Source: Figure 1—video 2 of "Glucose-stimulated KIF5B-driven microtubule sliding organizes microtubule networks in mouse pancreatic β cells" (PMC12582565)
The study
The authors ask how the microtubule network of insulin-secreting β cells is organised, and test whether the motor protein kinesin-1 KIF5B has a part in it, using the mouse insulinoma line MIN6 and mouse islets.

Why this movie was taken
It follows fixed marks on microtubules in live MIN6 cells without photobleaching. Cells co-express a rigor mutant of the kinesin-1 motor domain, which binds microtubules irreversibly, carrying a SunTag array, and a Halo-tagged antibody fragment that binds the array. Each spot is a mark on a microtubule. The antibody fragment also has a nuclear localisation signal, to lower background from unbound label. Three panels, one cell each: left, scrambled control shRNA (scr ctr); middle, Kif5b shRNA #1 (sh1); right, Kif5b shRNA #2 (sh2). Inverted grayscale: dark is signal. Single spinning disk confocal plane; each movie frame is a sliding maximum projection of 15 time frames. Clock 0.0 to 33.0 s, about 0.17 s per frame. Scale bar 5 µm.

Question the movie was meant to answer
How do the microtubule marks behave over time, and does this depend on KIF5B?

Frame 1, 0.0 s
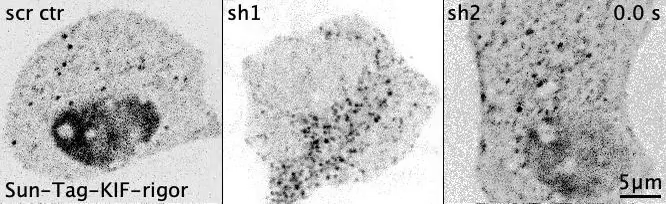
Insulin-secreting β cells carry a dense, largely non-radial microtubule network, many of whose filaments are known to start at the Golgi, with others lying along the cell edge. Kinesin-1 KIF5B moves cargo such as insulin granules on these tracks. In other cell types, kinesin-1 can also bind a second microtubule through its heavy-chain tail and slide one filament along another. The rigor motor domain cannot walk, so each mark should stay at one place on its microtubule lattice. A mark that travels therefore reports movement of the filament itself, whether by sliding, bending or drift of the whole cell, rather than growth at its tip. Comparing the control with two KIF5B-depleted cells asks whether such movement needs this motor.

At the start, all three cells carry discrete cytoplasmic marks. They are sparse and scattered in the control, crowded into a band beside a pale, probably nuclear region in sh1, and spread through the cytoplasm in sh2. Surplus antibody fills the control nucleus, leaving pale, probably nucleolar holes, and fills the sh2 nucleus more weakly. These differences probably reflect the ratio of antibody to SunTag and expression level, so mark number is no measure of microtubule density. A single time point cannot yet show whether any microtubule is moving.

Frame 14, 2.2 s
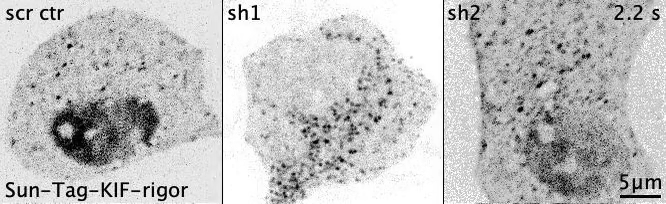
Over these first two seconds, the microtubule marks begin to behave differently in the control and the KIF5B-depleted cells. In the control, the marks are partly redistributed. The uppermost of a small chain above the nucleus fades by about 2 s without an exit path, and several marks become clearer above the nucleus, while the dark mark near the left cell margin and the high mark in the chain keep their places. The nucleus and cell outline hold still, so whole-cell drift does not explain this. Filament sliding or bending could carry marks away, but so could a microtubule leaving the focal plane, and no single mark can be followed along a clear path yet.

In sh1 and sh2, most prominent marks keep their places and spacing, including the sh1 band and the short row above the sh2 nucleus, suggesting that those filaments are largely immobile. Each image effectively pools about 1.5 s, so this frame no longer shares data with the first and the persistence is real. The contrast fits KIF5B-driven movement, but remains provisional.

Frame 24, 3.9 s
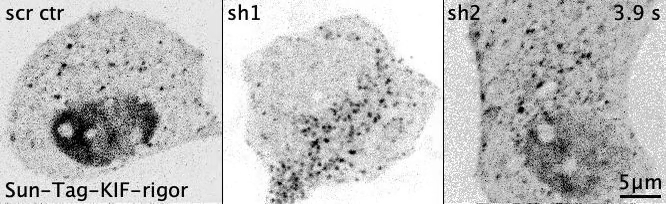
In the control cell the microtubule population looks mixed, with some filaments held in place while others shift along traceable paths. In the row above the nucleus, a mark that is compact at 2.2 s draws out along the row and lies about 0.7 µm farther from the left cell edge by 3.9 s, roughly 0.4 µm/s. The mark at the left cell margin shifts about 0.6 µm along that edge, and the two marks low in the chain close from 1.5 to 1.1 µm apart. Meanwhile the strong mark high above the nucleus stays put, as does the one just above the nucleus's left end, so KIF5B-containing cells also have immobile microtubules. The nucleus holds still, which excludes drift; sliding and local bending both remain possible.

In sh1, the filaments in the band hold their arrangement, with the same clusters and close pairs in place, although some weaker marks fade. The strongest sh2 marks, including the row in the upper cytoplasm and the mark beside the nucleus, also stay put. Fading without displacement probably reflects noise or small focal shifts, not transport. With no data shared with the previous image, the contrast gains modest support for KIF5B-dependent movement.

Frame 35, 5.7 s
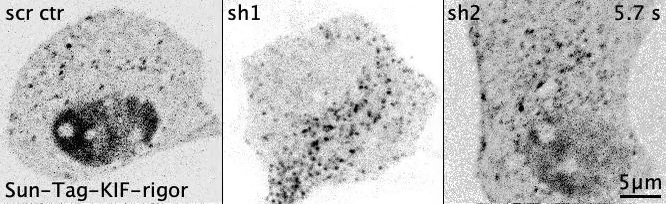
A control microtubule segment probably keeps moving lengthwise here, while the KIF5B-depleted filaments remain largely anchored. In the row above the control nucleus, the travelling mark forms a short double trail near 4.7 s and is compact again by 5.3 s, about 1.7 µm from where it lay at 2.2 s and farther from the left cell edge. At about 0.5 µm/s this is close to the speed at which stable microtubules slide in another cell type (PMC9998657). The mark at the left cell margin has moved about 1.2 µm along the edge since 2 s, and a weaker one 2.5 µm inside it travels a similar distance in parallel, so a shared local shift of that cytoplasm is possible there. The two lower chain marks close to about 0.85 µm. The high mark stays fixed, and the mark above the left end of the nucleus weakens in place.

In sh2, the strong mark beside the nucleus, the one next to the pale cytoplasmic patch and those along the cell edge all keep their places. The nuclear-side mark only lengthens slightly, by a fraction of a micrometre, as a small filament wobble within the 1.5 s pooled by each image could do. The sh1 filaments retain their band of clusters. The contrast supports KIF5B-dependent movement, though bending is not excluded.

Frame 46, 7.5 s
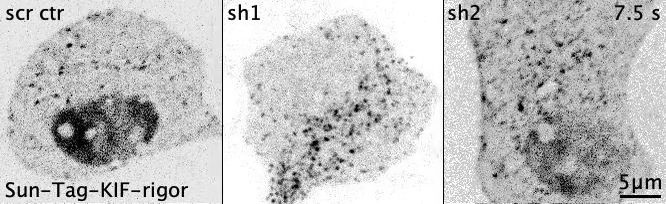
The control network shows small local adjustments after its earlier moves. The mark that travelled along the row above the nucleus rests until about 6.5 s, then starts back toward the left cell edge, by a few tenths of a micrometre. In the short chain below the high mark, the two lower marks draw into an elongated streak near 6.7 s, then reappear closer together, their spacing down from about 0.85 to 0.65 µm. Two rigor marks on one straight filament should keep their spacing, so they probably sit on different filaments, or on a segment that bends; the nucleus and the high mark hold still. A second mark becomes clear beside the high one without a visible path leading to it, so a filament entering the focal plane explains it as well as sliding does. Another, next to the left end of the nucleus, darkens in place, a reminder that changing intensity alone does not show movement.

Both KIF5B-depleted cells keep their main pattern: the sh1 band retains its clusters, and the sh2 mark beside the nucleus and the upper groups stay put while some edge marks fade. The control's movements are short here, so the contrast is modest, and bending remains as possible as KIF5B-driven sliding.

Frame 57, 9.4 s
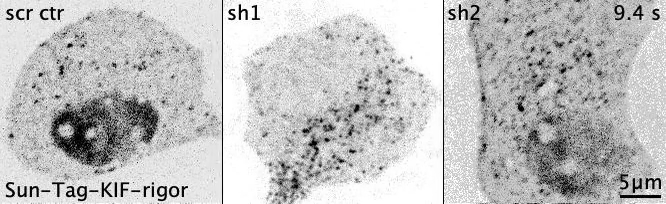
A control segment moves back along the row above the nucleus, while its neighbours stay held. The mark that had run outward along this row grows compact and darker as it returns another 0.4 µm toward the left cell edge by 9.4 s. Movement that reverses direction suits opposing motors, filament recoil or bending as well as one-way sliding. In the short chain below the high mark, the two lower marks now stay about 0.6 µm apart, so their approach has stopped. At the left cell margin, the weak mark darkens from about 8.2 s and shifts roughly 0.5 µm back along the edge. The high mark and nucleus hold still, which excludes drift. The mark beside the nucleus's left end that darkened earlier has now faded, so it was transient.

The sh1 band and the sh2 upper groups keep their arrangement, and the sh2 nuclear-side mark is compact again, in the same place. This supports wobble or blur rather than sliding for its earlier lengthening. The contrast with the control remains, on sub-micrometre moves.

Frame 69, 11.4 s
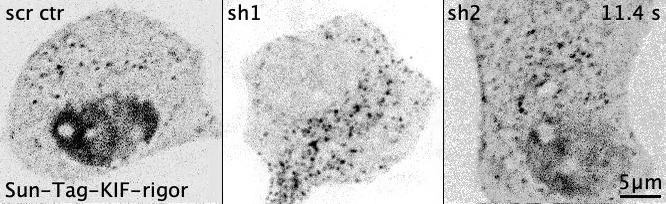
A control microtubule segment moves again here, continuing its return along the row above the nucleus. Its mark stays compact until about 10 s, stretches into a short arc along the row within about 0.7 s, then becomes compact again roughly 0.7 µm farther toward the left cell edge. The old and new positions show together for only about 1 s, which fits one mark moving within the 1.5 s that each image pools. Neighbouring marks in the row and the nucleus hold still, so cell drift is unlikely. This fits one filament sliding or bending past held ones, although two marks swapping brightness could mimic it. The high mark, steady until now, starts to shift away from the left cell edge, by about 0.3 µm, and the left-margin mark weakens without an exit path.

The sh1 band keeps its arrangement. In sh2, the upper groups persist, but the nuclear-side mark lengthens again and resolves into two parts. Local flexing or a neighbouring mark coming into focus could explain this, so depleted cells are not wholly motionless. A KIF5B-dependent difference gains modest support.

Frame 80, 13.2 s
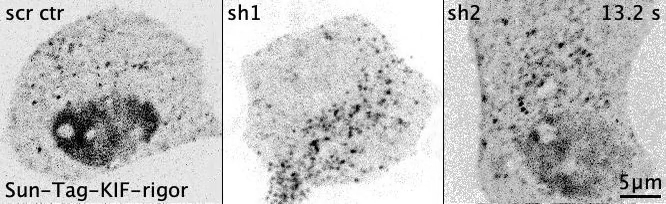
The control network loses and gains marks at scattered sites while part of its framework stays held. In the close pair low in the short chain, the lower mark dims and is nearly lost by 13.2 s without an exit path, while the upper one weakens but stays within about 0.2 µm of its place. They therefore do not behave as two marks on one filament leaving focus together. The high mark loses its compact form from about 12.5 s and spreads into a patch extending nearly 1 µm toward the nucleus, so its filament is no longer firmly held in focus. Below the nucleus's left end, a diffuse mark becomes compact and dark near 12.9 s, about 0.7 µm farther from the nucleus's upper side. A short slide or bend could do this, but so could a brighter neighbour entering focus. The two strong marks just above that end of the nucleus hold still, against cell drift.

The sh1 band stays anchored. In sh2, the mark beside the nucleus now resolves into a curved string of beads, while the upper groups largely persist. The beads outlast the 1.5 s that each image pools, so several marks on one flexing filament are likelier than one moving mark. This interval adds little to the KIF5B contrast.

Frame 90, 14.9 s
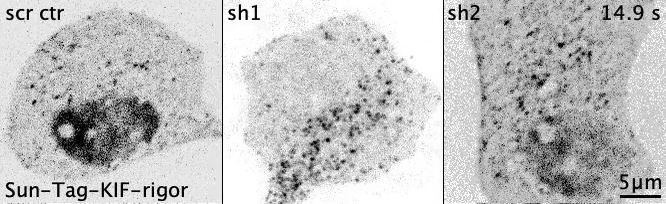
Part of the control network stays firmly held while other filaments come and go. The two strong marks above the nucleus's left end keep their places. The mark that was held high above the nucleus is now only a diffuse patch near its old site, as if its filament were flexing or leaving focus. The mark below the nucleus's left end stays dark until about 14.0 s, then dims sharply by 14.5 s as a faint line of spots, about 1.2 µm long, runs from it toward the cell edge. A weak remnant stays near its old place, so a brief sweep of that filament or several weak marks in focus explain the line equally well. At the nuclear rim, another mark lengthens away from the nucleus by perhaps a micrometre, faintly. A moving segment smeared by pooling could do this, but so could a neighbour appearing in line.

The sh1 band keeps its overall arrangement, with clusters changing in strength. In sh2, the beaded string beside the nucleus weakens without travelling, and many upper marks become streaks along a similar slant. The sh2 nucleus does not stretch along that slant, so the streaks are not readily explained by jolting of the whole cell; flexing or lengthwise shifts of a few tenths of a micrometre by roughly parallel filaments are likelier. Such small motion without KIF5B could be passive or come from other motors.

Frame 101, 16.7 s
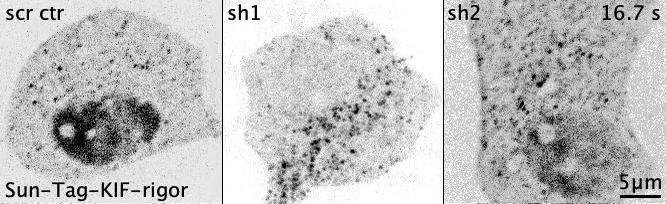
A control microtubule segment may be sliding here, and one line is notably straight. From the mark just above the nucleus's left end, a faint line of spots fills in from about 15.5 s, slanting up and away from the cell's left side, and spans 2 to 2.5 µm by 16.7 s. One mark travelling along that line would leave such a trail in the pooled images. However, the starting mark persists, shifting only about 0.3 µm the opposite way, so several weak marks on one filament entering focus fit at least as well. Farther up, the diffuse remnant of the high mark is lost by about 16.3 s, and a faint mark appears by 16.7 s about 0.9 µm farther from the left cell edge; these could be one filament moving on, but the link is weak. A fainter trail forms above the row of marks over the nucleus, again without clear direction. The row and nucleus hold still, against cell drift, while the mark that had lengthened at the nuclear rim is lost by about 16 s.

The sh1 band stays anchored. In sh2, many streaks become more compact by about 16 s with the main groups still in place, so whatever shifted them was small and reversible. The contrast gains modest support for KIF5B-dependent movement.

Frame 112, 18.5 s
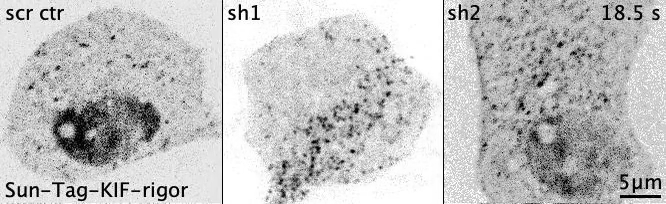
A control microtubule segment starts to move in the cytoplasm high above the nucleus. The faint mark first seen at 16.7 s darkens, stretches sideways by 17.7 s and lies about 0.5 µm farther from the left cell edge by 18.5 s, with its leading end ahead of that. Its path is still short, so sliding or bending could explain it.

The slanting line of spots above the nucleus's left end breaks up by about 17.5 s. A weak spot 1.7 µm up the slant remains until about 18 s and then fades, while the starting mark holds its place. This looks less like one sliding mark than like several weak marks passing through the focal plane. Between these, a held mark gains a faint trail of about 1.5 µm toward the left cell edge from roughly 17.9 s, and a small cluster remains at its outer end, without a resolved path.

The sh1 band keeps its arrangement. The sh2 upper marks become streaky again along their common slant, while the nucleus does not visibly stretch with them, which fits slight flexing of parallel filaments better than movement of the whole cell. This interval adds modest support for movement in the control, and little to how far it needs KIF5B.

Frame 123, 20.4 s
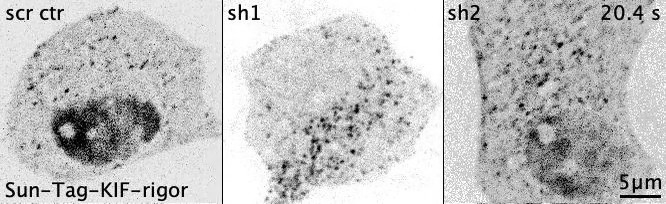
A control microtubule segment probably moves lengthwise here, along one of the best-resolved paths so far. The mark below the cell's top edge, already lengthened sideways at 18.5 s, advances away from the left cell edge while its trailing end fades, and by 20.4 s it is compact again roughly 1 µm on. Since it first appeared at 16.7 s it has covered about 1.6 µm. At about 0.5 µm/s this is near the roughly 0.7 µm/s at which stable microtubules slide in another cell type (PMC9998657), although bending or successive marks on one filament remain possible. The nucleus holds still, against cell drift.

Just above the nucleus's left end, a second mark becomes dark by 18.9 s, about 1.7 µm from the first along the slant of the 16.7 s trail, where a weak spot had lain until 18 s. The first mark dims only slightly and keeps its place. Both ends being occupied favours two marks on one filament, with the second returning to focus.

The sh1 band and the main sh2 groups keep their places despite some fading and streaking, so support for KIF5B-dependent sliding strengthens modestly.

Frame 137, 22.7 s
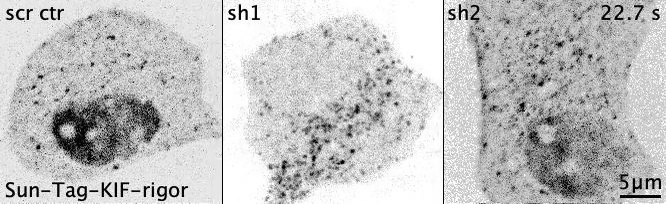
A control microtubule segment probably makes another short lengthwise move. In the cytoplasm above the nucleus's left end, a mark held since about 15.7 s draws out into a streak by about 20.7 s, then shrinks by 21.9 s to one compact mark about 0.8 µm from the streak's former middle and about 0.6 µm from its old place, away from the left cell edge. The nearest strong mark and the nucleus hold still, against cell drift, but beads fading along a stationary filament would look similar. Two marks toward the left cell edge trade brightness and shift by about 0.3 µm, which suggests a tethered segment. The mark that had travelled below the cell's top edge slows and fades out by about 22 s where its path ended.

A faint line again joins the two marks just above the nucleus's left end by 22.4 s, along the earlier slant. This favours several weak marks on one filament over a mark in transit, since both ends persist.

The sh1 band stays anchored. Marks across sh2 streak in parallel and become compact again by 22.7 s, with the nucleus unstretched, as a small reversible flexing of parallel filaments would do, while its strongest upper group weakens. KIF5B-dependent sliding gains a little support.

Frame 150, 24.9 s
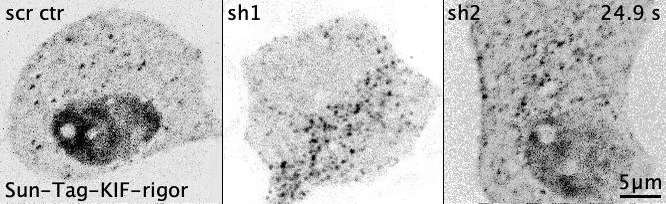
Control filaments near the nucleus stay held here, and marks on them go in and out of focus rather than travel. Just above the nucleus's left end, the upper of the two marks on the slant fades by 23.7 s, leaving at most a weak spot at the same place. The lower mark, drawn out a little at 23 s, becomes compact and dark again within about 0.3 µm of where it had been. A faint line joining the two while both were present points to several marks on one stationary filament, so sliding is not needed.

Farther above the nucleus, the compact mark left by the broken-up streak also fades. A streak appears about 2 µm away near 23.3 s and is compact and dark by about 24 s, farther from the left cell edge and roughly 0.5 µm beyond where it was first seen. No clear intermediate track links it to the faded mark, so they may be separate, though the streak itself could record a short slide. The left-edge pair and the nucleus hold still.

The sh1 band keeps its layout while some marks fade. The sh2 marks streak in parallel again, within a few tenths of a micrometre. KIF5B-dependent movement gains little.

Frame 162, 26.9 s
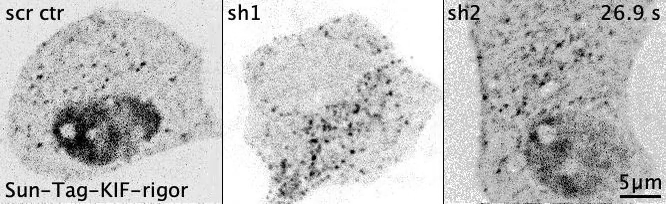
Several control microtubules probably come into focus together along the upper side of the nucleus, rather than one filament travelling there. By 25.9 s, marks appear at well-separated places along a slanting row, with more by 26.5 s. They span several micrometres too quickly for a single kinesin-1-driven segment. Farther above the nucleus, the dark mark seen from about 23.5 s fades by about 26.2 s; allowing for the 1.5 s that each image pools, it was in focus for only about 1.5 s. Its neighbour, about 1.4 µm farther from the left cell edge, has been in the same place since before 23 s and simply darkens, so the two are separate marks and nothing moved from one to the other. The left-edge pair, the darker mark beside the nucleus and the nucleus itself hold still.

The sh1 band keeps its layout, although its lower cluster blurs. Marks across sh2 streak in parallel from 25.9 s, again without stretching of the nucleus, which fits slight flexing of parallel filaments. Support for KIF5B-dependent sliding is little changed.

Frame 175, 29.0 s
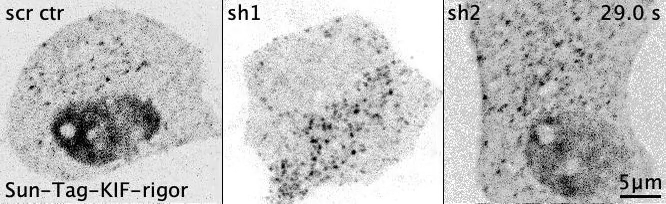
The control network keeps mixing held filaments with brief traces that could be movement. From about 28.0 s, faint slanting lines of spots, each roughly 2 µm long, appear in the cytoplasm above the nucleus. Pooling would draw such trails behind marks on filaments sliding lengthwise. But no compact mark is seen to lead any line, and the clearest includes two marks that had been held there, so several weak marks on filaments entering focus fit too. Nearer the nucleus, one mark darkens without moving, showing a firmly held filament close by, and the nucleus itself rules out drift of the whole cell.

The left-edge pair trades brightness again: the upper mark lengthens by 27.5 s, shifts a few tenths of a micrometre and weakens, while the lower one darkens within about 0.2 µm of its old place. This still suggests a tethered segment. The mark below the nucleus's left end fades, having shifted by only a few tenths of a micrometre.

The sh1 band keeps its layout, and the sh2 streaks become more compact again with the main groups in place, as after earlier small reversible shifts. The new control lines add only modest support for KIF5B-dependent sliding.

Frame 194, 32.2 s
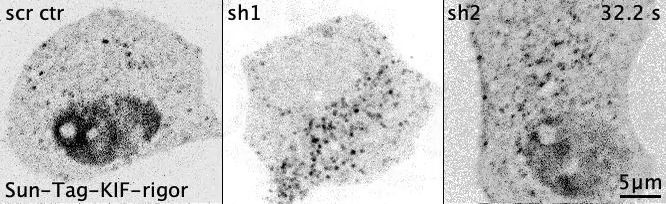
The control filaments that drew faint slanting lines now lose them, leaving mainly held marks. The clearest line, about 1.8 µm long in the cytoplasm above the nucleus, is still present at 29.5 s but gone almost as a whole by 30.0 s, replaced by a loose cluster around the same place. A mark travelling steadily at kinesin-1 speed should vanish from the tail forward as pooling drops its old positions, so this favours several marks on one filament passing briefly through focus, or a fast flick, and weakens even the modest support I gave these lines at 29.0 s.

Higher in the cell, a mark that became clear only at about 28.7 s turns strong and shifts about 0.5 µm away from the left cell edge by 32.2 s, slowly enough for bending or a short slide. Beside the cluster, one mark darkens by 30.0 s and holds its place, while the strong mark nearer the nucleus fades where it stands over about 2 s. The left-edge marks also remain.

The sh1 band keeps its layout. The sh2 marks streak in parallel, then compact by 31.2 s, and some weaker ones fade. Sliding that needs KIF5B gains little here; it still rests on the short control moves seen earlier.

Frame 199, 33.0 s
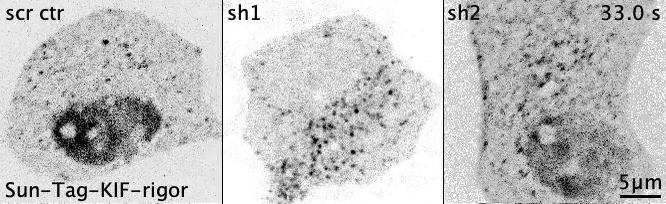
The control network ends with held filaments among others that probably pass in and out of focus. Between the nucleus and the loose cluster, one mark darkens in place by 32.9 s, and the strong mark that arose high in the cell near 28.7 s and the cluster's upper mark also stay put. At the left cell edge, the darker mark of the pair fades where it stands. A faint mark appears about 2 µm farther up that edge from 32.7 s, but no track joins them, so I would not call this sliding. The sh1 band keeps its layout, and the sh2 marks streak in parallel from about 32.5 s, again without the nucleus.

Over the whole movie, control marks change places far more than those in either depleted cell. Beyond chance, about a fifth of control marks still have a mark within 0.4 µm after 10 s, against about half in sh1 and sh2; after 30 s the shares are almost none and about a third. Among marks that can be followed for 10 s, roughly a quarter have shifted by more than 0.5 µm in the control and one in twenty in the others. Together with a few probable moves of 1 to 1.7 µm, this fits KIF5B driving filament movement, but focus changes add to the turnover, and with one cell per condition it remains suggestive.

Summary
Β-cell microtubules form a dense, mostly non-radial network. Because the rigor motor cannot walk, a travelling mark reports movement of the filament carrying it. In the control, held filaments lay among others whose marks came and went throughout. A few segments probably moved while the nucleus held still. A mark in the row above the nucleus ran about 1.7 µm away from the left cell edge (2.0–5.3 s, roughly 0.5 µm/s), then came back in short steps (6.5–11.4 s). A mark below the cell's top edge moved about 1.6 µm (16.7–20.4 s, also roughly 0.5 µm/s). Marks near the left margin shifted about 1.2 µm in parallel (2–5.7 s). Even a long-held mark high in the cell loosened from about 10 s and was lost by 16.3 s. Other candidates, including slanting lines at 15.5–18 s and 28.0–30.0 s, fit several marks on one filament passing through focus at least as well.

In sh1, the band beside the pale, probably nuclear region kept its layout to 33.0 s, although single marks faded or changed strength. In sh2, the main groups kept their places but weakened. Its marks repeatedly streaked in parallel by a few tenths of a micrometre or less while the nucleus did not, which fits slight flexing of parallel filaments. Marks beside its nucleus lengthened from 9.4 s and stayed beaded to about 18 s.

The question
Mostly, for these three cells. Control marks are a mixture: some stay fixed, many appear or vanish, and a few probably move 1–1.7 µm, outward and back. Beyond chance, about a fifth of control marks still have a mark within 0.4 µm after 10 s, against about half in sh1 and sh2; after 30 s almost none, against about a third. Of marks followed for 10 s, roughly 27% shifted more than 0.5 µm in the control and 5% in each depleted cell. The difference holds when equal numbers of the strongest marks are compared, and bleaching was slight, so neither sparse marks nor fading explains it. This fits KIF5B driving microtubule movement. With one cell per condition, a single focal plane and about 1.5 s pooled in each image, the movie cannot separate sliding from bending or focus changes in most cases, nor show how general the dependence on KIF5B is.

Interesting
1. Held and probably moving filaments lie close together in the control (5.3, 11.4, 20.4 s). Crosslinkers or Golgi and cortical anchors may hold one subset. Moderately sure of the mixture, unsure of the cause. Test by tracking marks alongside Golgi and cortical labels, then removing candidate anchors.

2. One control mark ran out along a row and then back (2.0–11.4 s). Kinesin-1 on neighbours of opposite polarity, dynein, or elastic recoil could each reverse a filament. Fairly sure of the path, unsure of the cause. Test with fast volumetric imaging of marks plus a microtubule polarity marker, with and without dynein inhibition.

3. The sh1 marks crowd beside the nuclear region, while control marks are scattered. Without KIF5B, filaments might stay near where they form, or this may reflect expression level or the stable microtubules that rigor kinesin-1 is known to prefer (PMC9998657). Low confidence. Test by staining total and acetylated microtubules in many cells, with shRNA-resistant KIF5B as rescue.

